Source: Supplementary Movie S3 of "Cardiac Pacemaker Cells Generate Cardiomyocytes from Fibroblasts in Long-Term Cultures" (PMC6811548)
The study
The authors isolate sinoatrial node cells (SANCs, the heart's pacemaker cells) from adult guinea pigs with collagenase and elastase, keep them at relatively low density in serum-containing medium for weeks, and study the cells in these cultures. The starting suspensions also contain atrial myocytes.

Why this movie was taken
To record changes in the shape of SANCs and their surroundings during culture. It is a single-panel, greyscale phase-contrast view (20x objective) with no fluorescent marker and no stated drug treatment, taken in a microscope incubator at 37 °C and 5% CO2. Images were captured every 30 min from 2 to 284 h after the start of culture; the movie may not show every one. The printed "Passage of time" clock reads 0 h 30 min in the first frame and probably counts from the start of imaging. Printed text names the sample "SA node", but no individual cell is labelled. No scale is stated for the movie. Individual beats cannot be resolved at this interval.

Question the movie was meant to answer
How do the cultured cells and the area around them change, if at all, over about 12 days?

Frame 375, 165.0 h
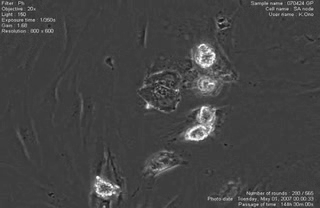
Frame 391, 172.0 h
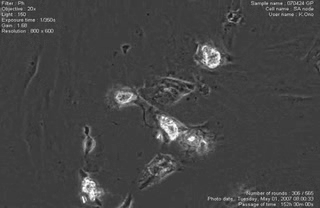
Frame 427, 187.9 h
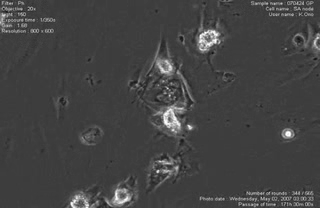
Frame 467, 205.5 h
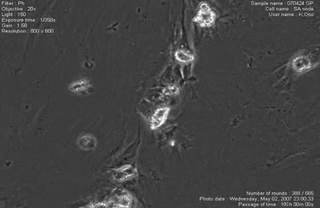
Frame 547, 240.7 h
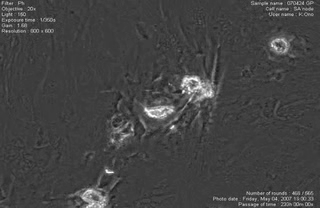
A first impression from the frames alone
Scattered rounded cells become a lasting chain that changes its direction as a unit. Frames: up to about 83 h the refractile cells are scattered. From about 144 h most of those in view lie in a roughly vertical file that includes the central cell. By about 215 h the file is diagonal and joined by strands, and it remains so to the end although the spacing changes. The notes describe local gathering and separation but not the persistent line. Inference: aligned fibroblast-like cells and adhesion may assemble myocytes into a cord, which could be a way for dissociated nodal cells to regain neighbours. One field and few cells make chance alignment possible.

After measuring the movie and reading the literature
Heart cells line up inside a beating cluster
In one field of a pacemaker-cell culture, four of the six large bright or textured bodies in view at the end lay along one fibre-joined strip that bent, shortened and tilted back and forth; most of this strip is the beating cluster the authors already outlined, and it did not turn as one rigid unit.

What cannot be tested comes first: beating, cell identity and pulling force are not visible in this movie, and none of the five other movies opened follows cells for days. Everything below is one field.

Isolated sinoatrial node cells must meet neighbours again before they can beat together. The first reader saw scattered rounded cells become a lasting chain that turned as a unit. Part of this holds. At the end, four of six large bodies lie along one strip, with strands joining members in enlarged frames. The tracked central bright cell stays within 15 px of the line between top cell and bottom cluster in 77 of 77 frames from 489 on.

Much goes against the stronger wording. At frame 375, where the reader starts the file, six cells are no straighter than random points often are (p=0.29), and cells still change places until about frame 427. Allowing for choosing the best-fitting bodies, only 2 of 22 sampled frames are straighter than chance at 5%, and 0 of 15 from frame 489. The joining is better supported than the straightness.

Turning as a unit is not supported. The axis dips from about 65 to 46 degrees and returns to 69. Upper and lower segments share slow trends (r=0.68) and change in the same direction in 48 of 69 overlapping windows, but short-term changes barely correlate (r=0.18), and length falls by about a third and partly recovers. The strip behaves like something soft. Drift cannot alter relative angles and lengths, though an off-chain cell also moved.

The best explanation is an elongated cluster in which fibroblast-like cells gather between myocyte-like cells and draw them about. Fibres flanking the strip lie within 20 degrees of it in 63 of 77 frames, but texture is weakly ordered, the two sides differ, and short-term changes of texture and axis are weakly related (r=0.28). A boundary between two fibre domains remains a possible, untested reading.

The source paper largely has this. Fig. 1C-f is this field at 284 h; arrowheads enclose the diagonal corridor with top doublet and central cell as one beating cluster, and the text describes fibroblasts moving in and the clusters expanding. It does not describe the tilt or shortening. Fibroblast guidance of cardiomyocytes (PMC9771596) and fibroblast bridging of lined-up ones (PMC3123623) are known in imposed geometries. Low interest: a real but soft cluster, over-read as a rigid chain.

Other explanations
1. Chance straightness of 4-6 bodies, noticed after viewing. For: selection-aware p<0.05 in only 2 of 22 sampled frames. Against: B remains near the line in 77 of 77 frames and strands join members. Compatible with the main explanation (chance sets straightness, strands the joining); about 0.5 likely as the reason for straightness.
2. Guidance by fibroblast grain, or position on a boundary between two grains. For: flank texture near the axis in 63 of 77 frames; left steeper, right shallower. Against: low coherence, far-field order nearly lost late (0.03), weak or negative short-term coupling to the axis. About 0.2 as main cause.
3. Rigid rotation of a cord (the title). For: same-sign changes in 48 of 69 overlapping windows, slow r=0.68. Against: short-term r=0.18, length change, return of the axis. About 0.05.
4. Drift or registration. For: R, off the chain, also moved 28 px left and 13 px up while E moved 23 px left (frames 505-541). Against: T moved 38 px down meanwhile, and a shift cannot change relative angles and lengths. About 0.03.
5. A re-formed nodal cord firing together: calcium and connexin tests cannot be run; cannot be decided.

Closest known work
Nearest: PMC6811548 (opened, source): same field, same elongated beating cluster, fibroblast gathering and merging. Left as new: only the description of the file's tilt, bending and shortening, and its extension to the bottom cluster.
PMC9771596 (opened, selected passages): cardiac fibroblasts give structural guidance for orientation and elongation of stem-cell-derived cardiomyocytes; differs in imposed patterns and cyclic strain.
PMC3123623 (opened, selected passages): fibroblasts bridge lined-up cardiomyocytes and synchronise them; differs because microchambers imposed the line.
PMC13663954 (opened, selected passages): adult mouse sinoatrial culture; displayed time-lapse lasts 45 min, no multi-day lining up in the passages read.
PMC4632504 (opened, but the keyword search returned only references): by abstract, coupling in myocyte-fibroblast co-culture.
PMC10019763 (not opened, abstract opening): myoblast sheets as nematics with bilayering; bears only on the grain-boundary idea.
PMC3367809 (not opened, abstract opening): follow-the-leader chain migration; the present file does not travel as a stream.

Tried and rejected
Automatic segmentation of all bright objects with a random-position null: misses dim members and counts debris; gives mixed p (0.02-0.81). Whole-field fibre orientation against axis: r=0.50, confounded by the chain's own strands and slow trends; repeated in near and far bands and in flanks excluding the strands, where short-term coupling was weak (r=0.28) and the left side negative (-0.16). Automatic tracking of dim C and D jumped to brighter cells. Replication: no multi-day sequence in the five movies opened. Literature searches found no direct match for self-assembled nodal cords; the search covers openly licensed titles and abstracts only.

